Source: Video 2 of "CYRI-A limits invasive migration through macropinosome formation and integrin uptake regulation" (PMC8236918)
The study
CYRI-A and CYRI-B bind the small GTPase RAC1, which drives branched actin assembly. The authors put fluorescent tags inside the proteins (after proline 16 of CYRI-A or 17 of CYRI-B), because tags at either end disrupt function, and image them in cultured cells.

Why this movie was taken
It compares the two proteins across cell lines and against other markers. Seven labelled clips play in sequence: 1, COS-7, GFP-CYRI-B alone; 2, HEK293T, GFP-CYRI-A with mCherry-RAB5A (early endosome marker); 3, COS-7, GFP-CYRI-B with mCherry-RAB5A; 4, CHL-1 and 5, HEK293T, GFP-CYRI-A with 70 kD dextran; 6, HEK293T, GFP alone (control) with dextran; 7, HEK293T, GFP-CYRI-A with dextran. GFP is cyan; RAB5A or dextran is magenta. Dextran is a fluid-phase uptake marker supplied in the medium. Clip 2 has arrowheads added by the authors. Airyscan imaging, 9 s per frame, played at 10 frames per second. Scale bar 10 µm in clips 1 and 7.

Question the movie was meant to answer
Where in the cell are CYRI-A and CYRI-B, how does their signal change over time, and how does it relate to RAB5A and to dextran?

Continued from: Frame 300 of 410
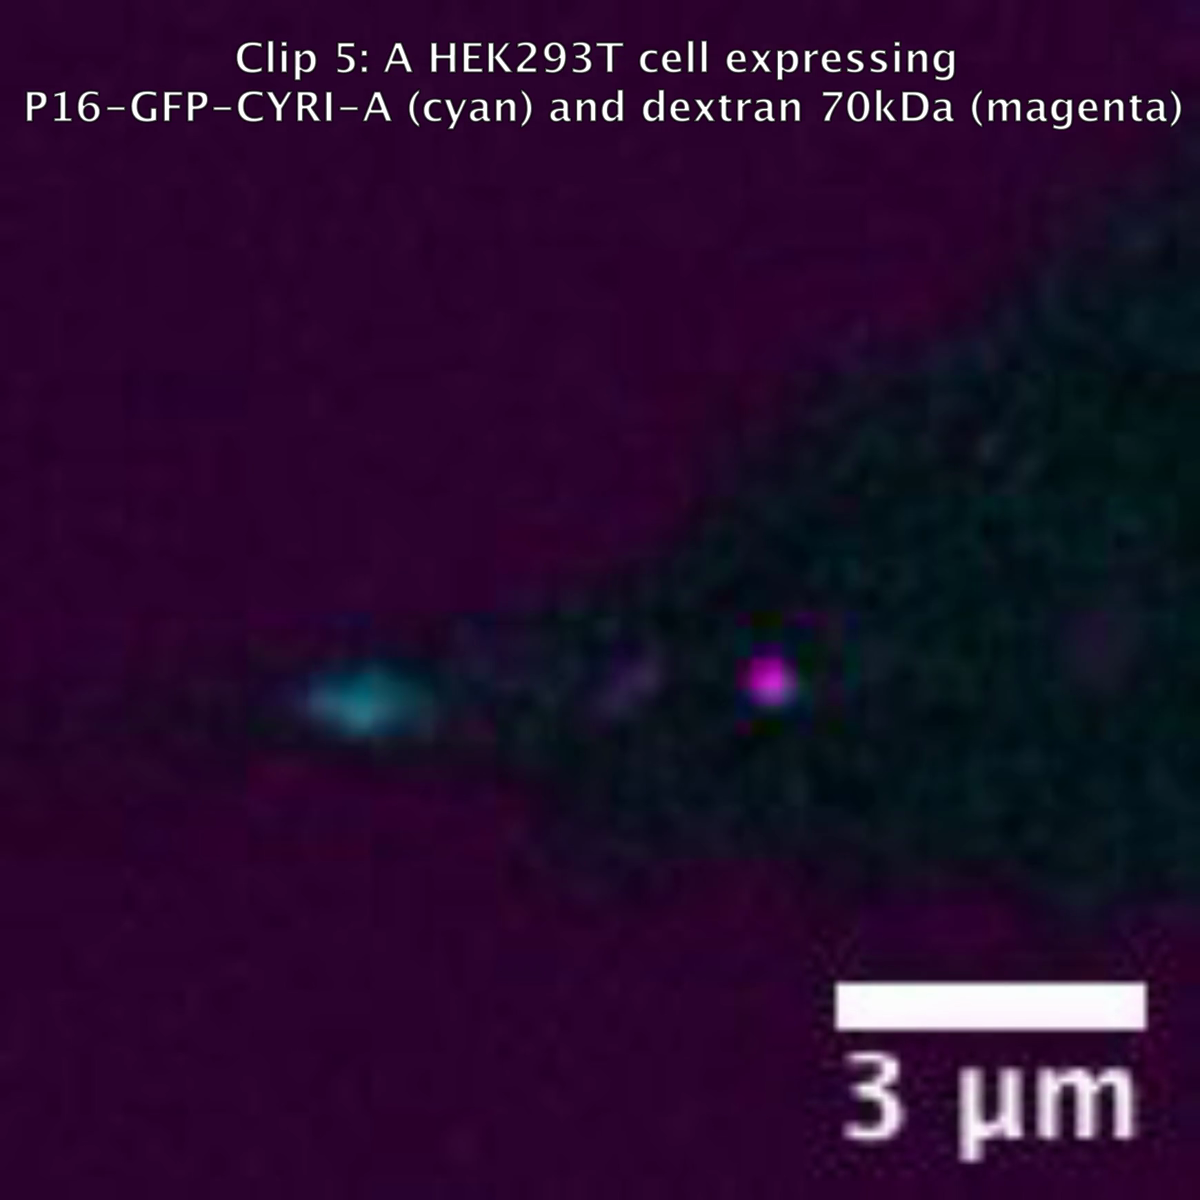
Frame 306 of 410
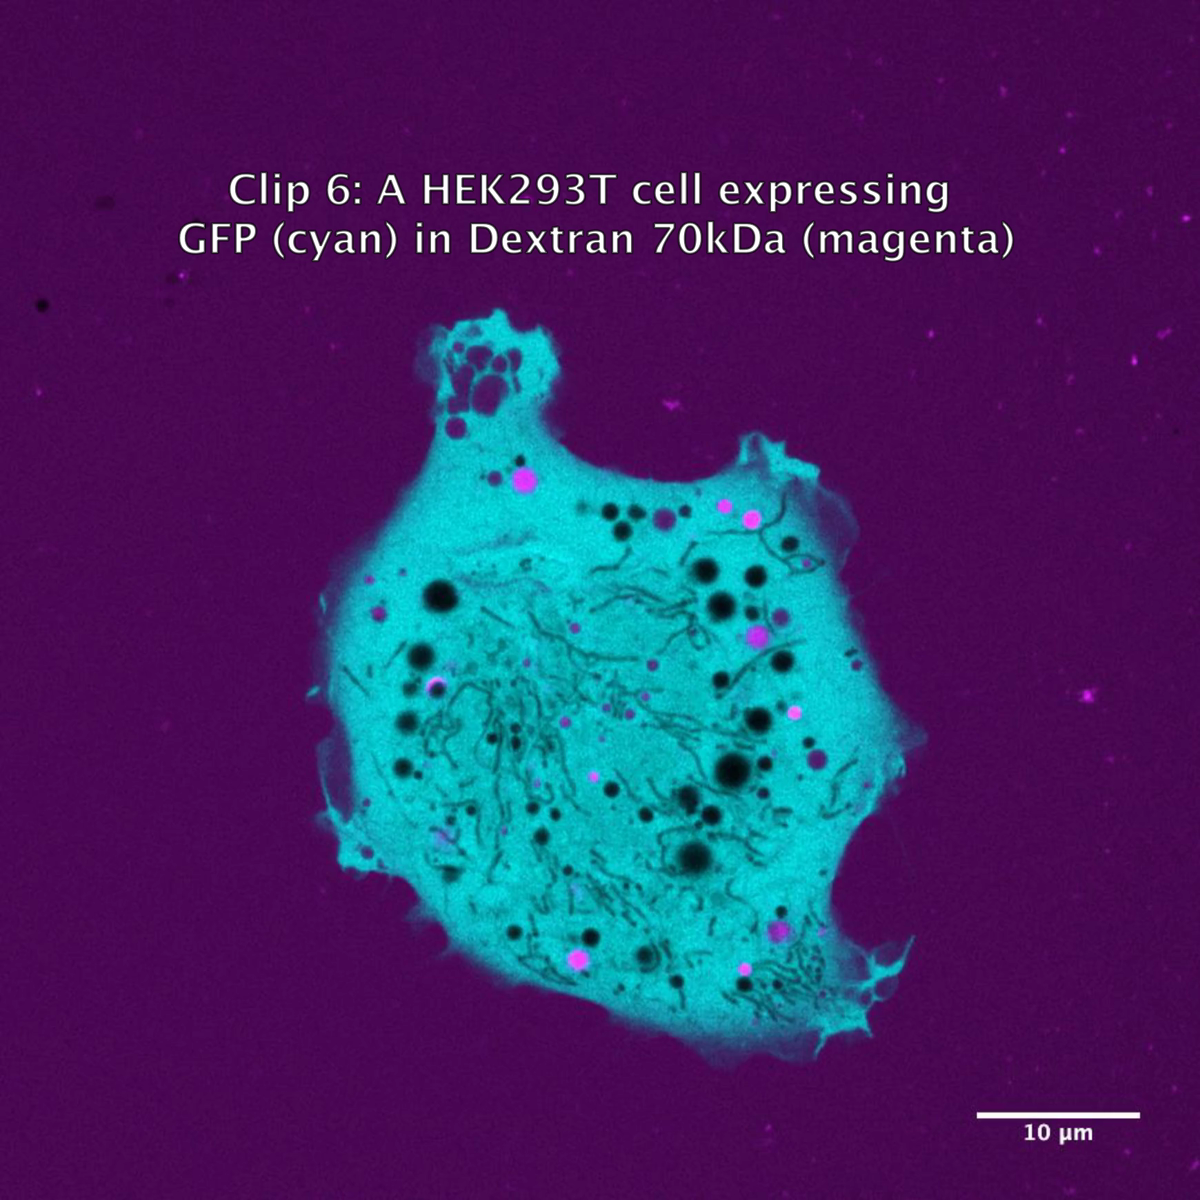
The control cell drinks medium without gathering GFP on its uptake compartments, so a coat is not something any cytosolic green protein would produce. This is a different HEK293T cell, expressing GFP alone. GFP has no known membrane target and fills the cytosol evenly, while organelles exclude it: threads that are probably mitochondria, and round bodies without dextran that may be lipid droplets or older vacuoles.

Dextran fills many other bodies, from about the medium's level to far brighter, and none carries a distinct GFP ring. The brightest probably hold concentrated, older cargo. In a ruffled protrusion, a cluster of lumens near the medium's level fits newly formed macropinosomes or cups still open to the medium. The bright walls between them are most simply thin cytoplasm.

The strong cytosolic GFP could hide a weak coat, but not one outshining the cytosol as CYRI-A's did. Uptake itself evidently does not require tagged CYRI-A.

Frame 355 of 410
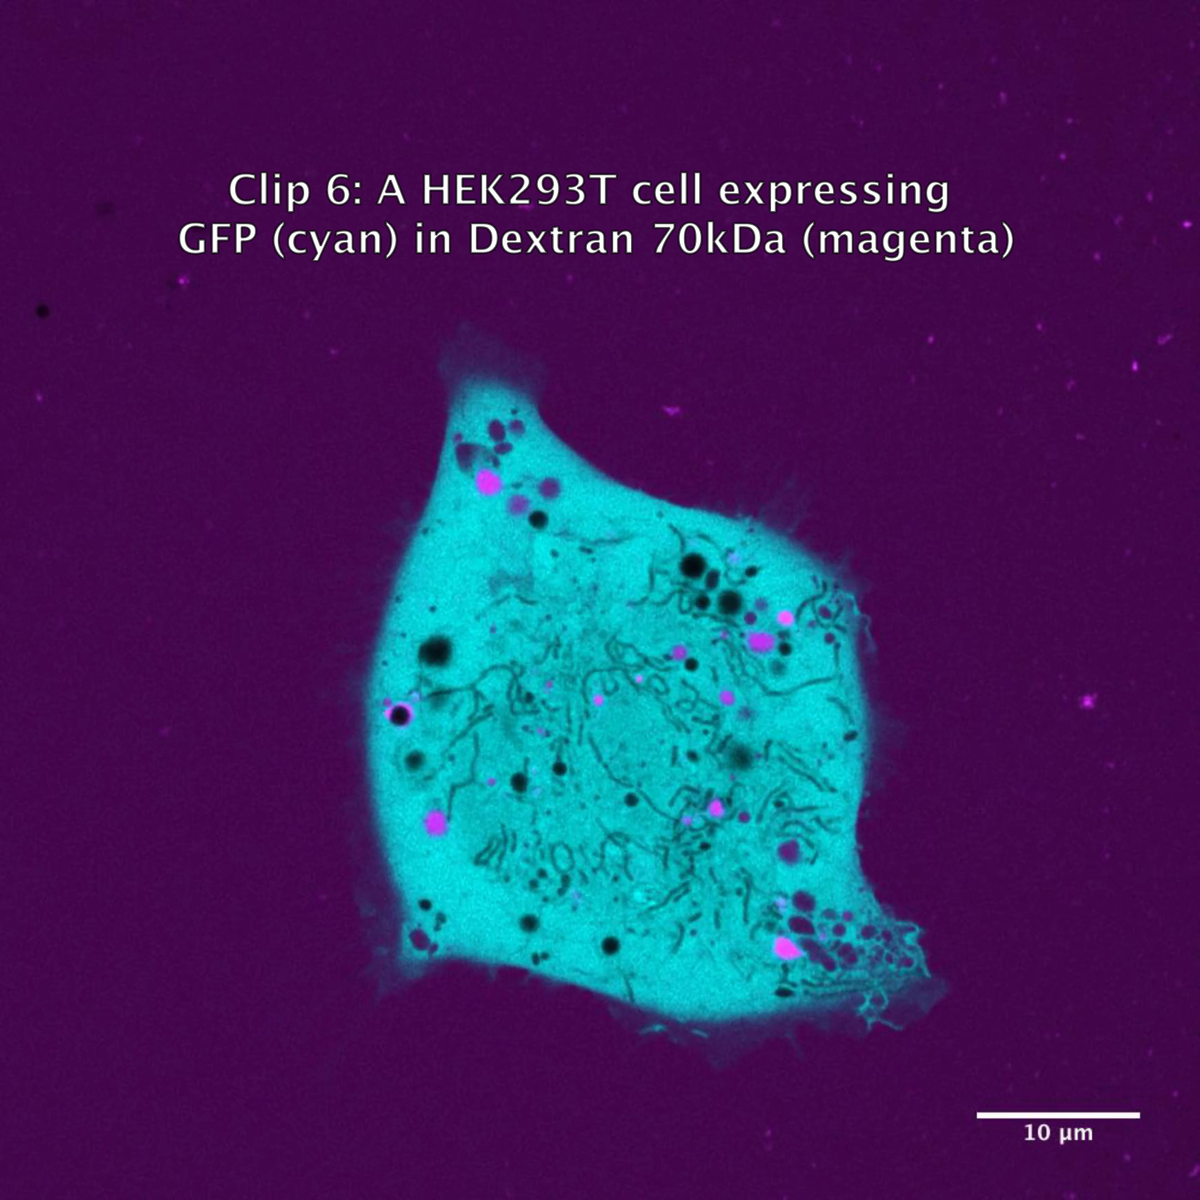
The control cell keeps making uptake compartments for over seven minutes, yet GFP never gathers into a distinct ring around one. New lumens near the medium's dextran level appear in ruffled margins, most clearly in the lower protrusion, where a foamy cluster builds up. Meanwhile the lumens in the upper protrusion become fewer and smaller as its ruffled end retracts. One of these moves toward the cell body and shrinks from about 3 to 2 µm across in some two minutes, as expected of a maturing macropinosome. Its dextran stays near the medium's level rather than concentrating, so it probably loses fluid and cargo together, or is sliced further from its middle as it shifts; it later fades out of focus. The very bright dextran body beside it was already bright at the start, and keeps its level, so it is older cargo.

Because young and older compartments all lack a coat, the control was not simply sampled at the wrong stage. CYRI-A's transient rings therefore reflect its own binding, not crowded cytosol around a vesicle. A dextran rim around a dark body, seen repeatedly near one side, probably marks an endosome wrapped around or enclosing it; the rim is cargo, not GFP.

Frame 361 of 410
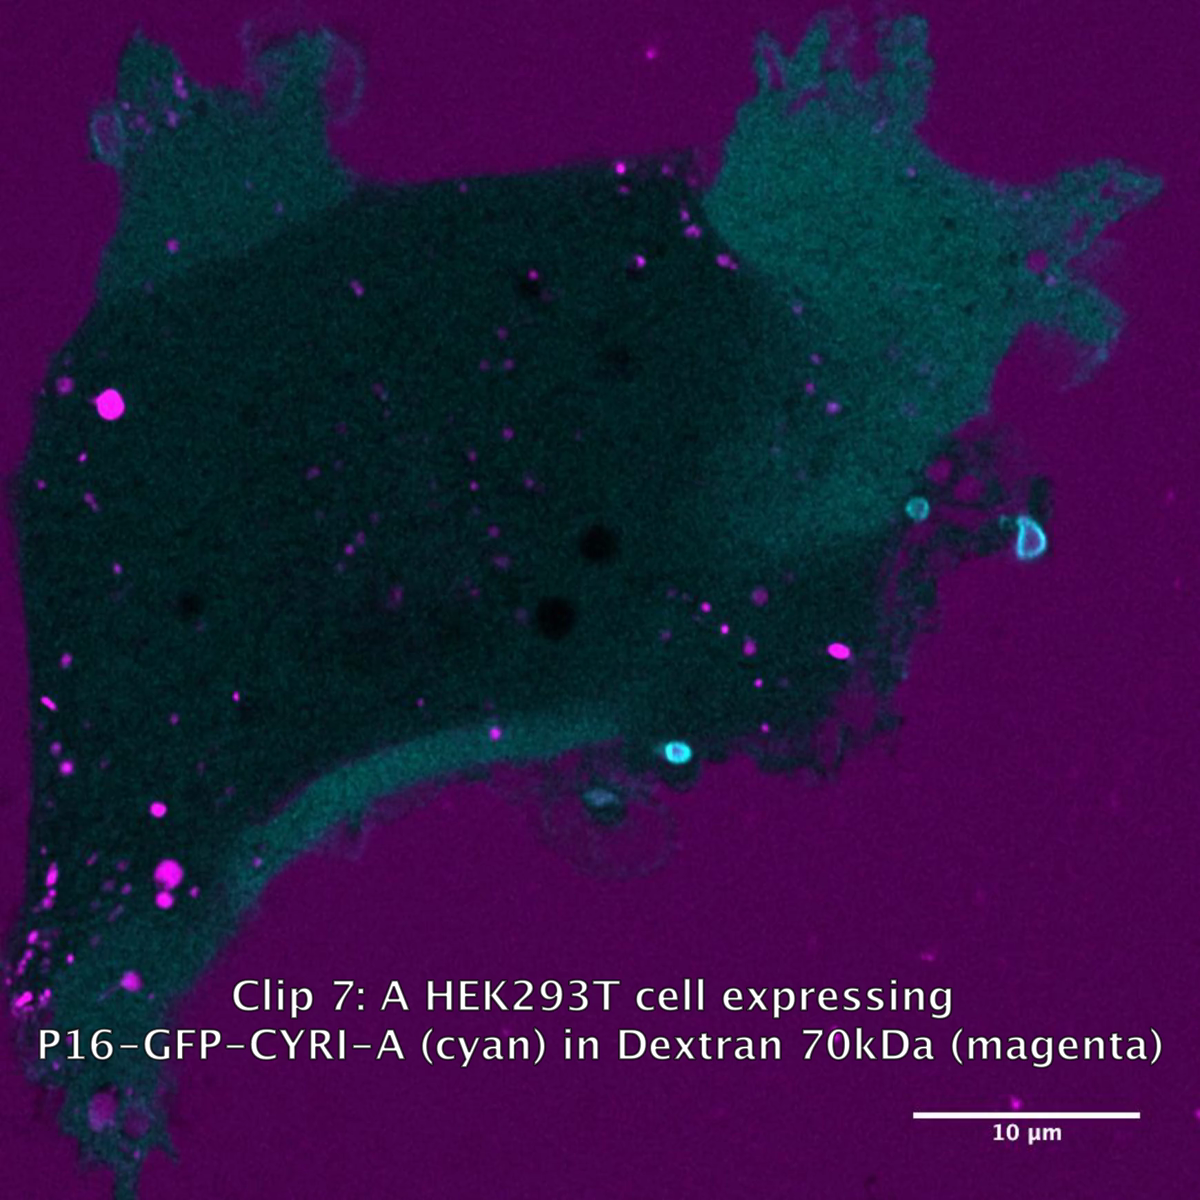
CYRI-A again gathers on a select few compartments in this new HEK293T cell, giving a direct contrast with the GFP-only control in the same cell type. Three distinct coats, about 1 to 2 µm across, sit at one ruffled margin and far outshine the faint cytosol. The largest, a teardrop near the tip of a thin extension, surrounds dextran near the medium's level, so it could be a fresh macropinosome or a cup still open outside this plane. A rounder ring lies closer to the cell body, and a thick-walled one at the lower edge. Beside that, a weaker patch lies within a faint membrane loop roughly 6 µm wide, perhaps a circular ruffle.

Many deeper bodies hold dextran, several brighter than the medium, and lack a visible coat, consistent with older cargo. Brighter cytosolic zones with sharp borders may be overlapping cells or lamellae rather than local recruitment. One moment cannot establish the compartments' ages.

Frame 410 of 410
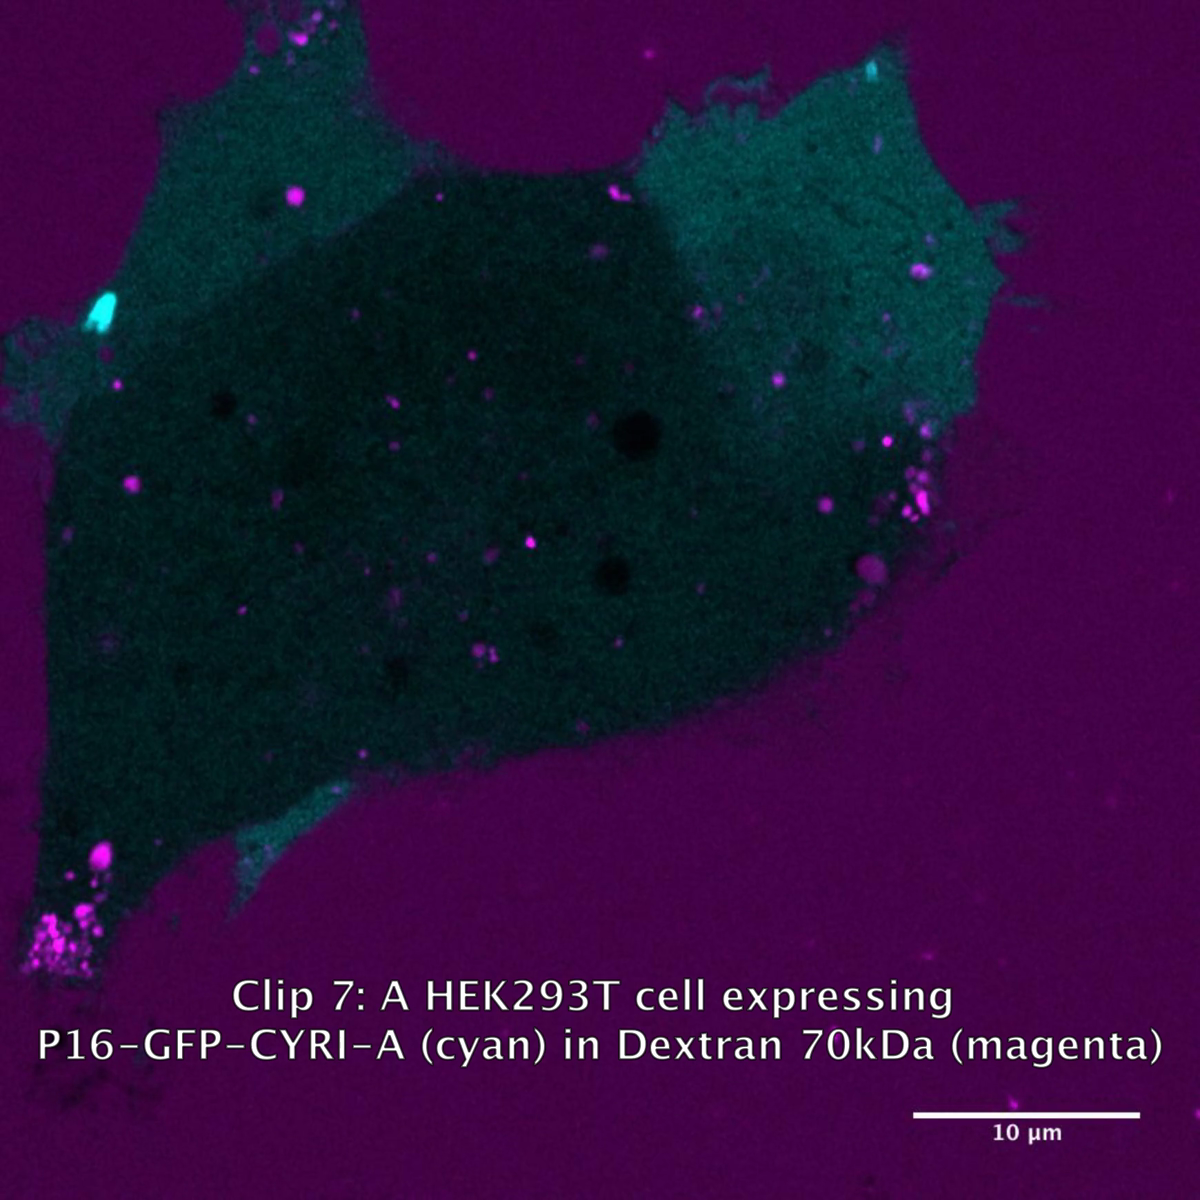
CYRI-A recruitment keeps moving between active regions, and each coat is brief. All three coats seen at the start are gone or nearly so within about 30 s, one of them visibly leaving a bare dextran body. New ones replace them on the same ruffled side: a ring about 1 µm wide and a short rod beside it, which last about 90 s or less and are also gone by 2.4 min. Meanwhile a faint loop at the upper-left edge fills into the largest coat, over 2 µm long, and fades in about a minute, leaving dextran bodies in its place. A ring roughly 3 µm inside that same lobe then keeps its coat for about 90 s, so CYRI-A is not confined to the margin itself. Coats later flare in both upper protrusions, and the upper-left tip is left with bare dextran bodies. Finally a small ring and strip on the left flank give way to a dense, elongated patch about 2 µm long, perhaps a folded or collapsed macropinosome. Such late brightening excludes bleaching as the cause of the earlier losses; brief local RAC1 activity is the likely driver.

Older cargo gathers without CYRI-A. As the lower protrusion retracts, bright dextran bodies pack into an uncoated cluster, through retraction, transport or both.

The lower bright strip shrinks to a flap beyond the dim cell's edge, strengthening the overlapping-cell reading, so these coats may belong to more than one cell.

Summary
CYRI-A and CYRI-B cycle between a cytosolic pool and selected membranes; earlier work says they bind active RAC1 and restrain branched actin. The seven clips show different cells, so times run within each clip. In COS-7, CYRI-B marks long tubules that rearrange over about 7 min (clip 1). In clip 3, a tubule network partly sharing RAB5A gives way within about 8 min to vesicles carrying both proteins, then RAB5A alone; only brief, small recruitments follow in the next 7 min. In HEK293T, a CYRI-A compartment near the cell edge swaps its coat for RAB5A in under a minute, and two more follow in the same order (clip 2). In CHL-1 and HEK293T, CYRI-A coats dextran-containing compartments for roughly one to two minutes, then leaves, the final loss taking as little as 27 s, while dextran remains in those that could be followed. GFP alone forms no coats in about 7 min of uptake. The coats therefore probably mark an early stage of macropinosome formation and maturation, ended perhaps by local RAC1 inactivation.

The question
The movie answers this partly, and most clearly for CYRI-A. CYRI-A sits on compartments near ruffled margins, transiently, with RAB5A rising only as CYRI-A falls (frames 56–105). It surrounds dextran, then leaves retained cargo (216–245, 251–300), and recurs at active regions, once about 3 µm inside the cell (361–410). The GFP control (306–355) shows this is specific. CYRI-B occupies cytosol, cell edge, a few small rings and changing tubules (1–50). It overlaps RAB5A on parts of tubules and then on vesicles before fading (111–163), while most RAB5A endosomes lack it. CYRI-B was not imaged with dextran here; in other work it marks dextran-labelled macropinosomes, and RAB5 arrives about 50 s after they are internalised (PMC11219039). The two CYRIs were never imaged together and RAC1 was not shown, so their relative order and recruiting signal remain open.

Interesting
1. CYRI-B tubules appear to become round RAB5A vesicles (frames 111–163), one ring arising at a branch point where RAB5A was already present. Tubules may round up, fragment or collapse into docked endosomes. I am moderately sure of the conversion, less of a surface origin. Fast volumetric imaging with dextran and a washable surface dye could test both.

2. A lumen that has nearly lost CYRI-A meets a dense CYRI-A patch, and a new coat then surrounds a dextran lumen there before leaving again (216–245). Fusion with a folded, coated macropinosome could return a compartment to an earlier state. My confidence is moderate in the sequence, low in the identity of the lumen. Light-sheet imaging with a membrane marker and a RAC1 activity sensor could settle it.

3. In the control cell, a dextran rim surrounds a dark body (306–355). An endosome may wrap around or enclose a lipid droplet or vacuole. I am fairly sure of the rim, unsure of the dark body's identity. A neutral-lipid dye and correlative electron microscopy would identify it.

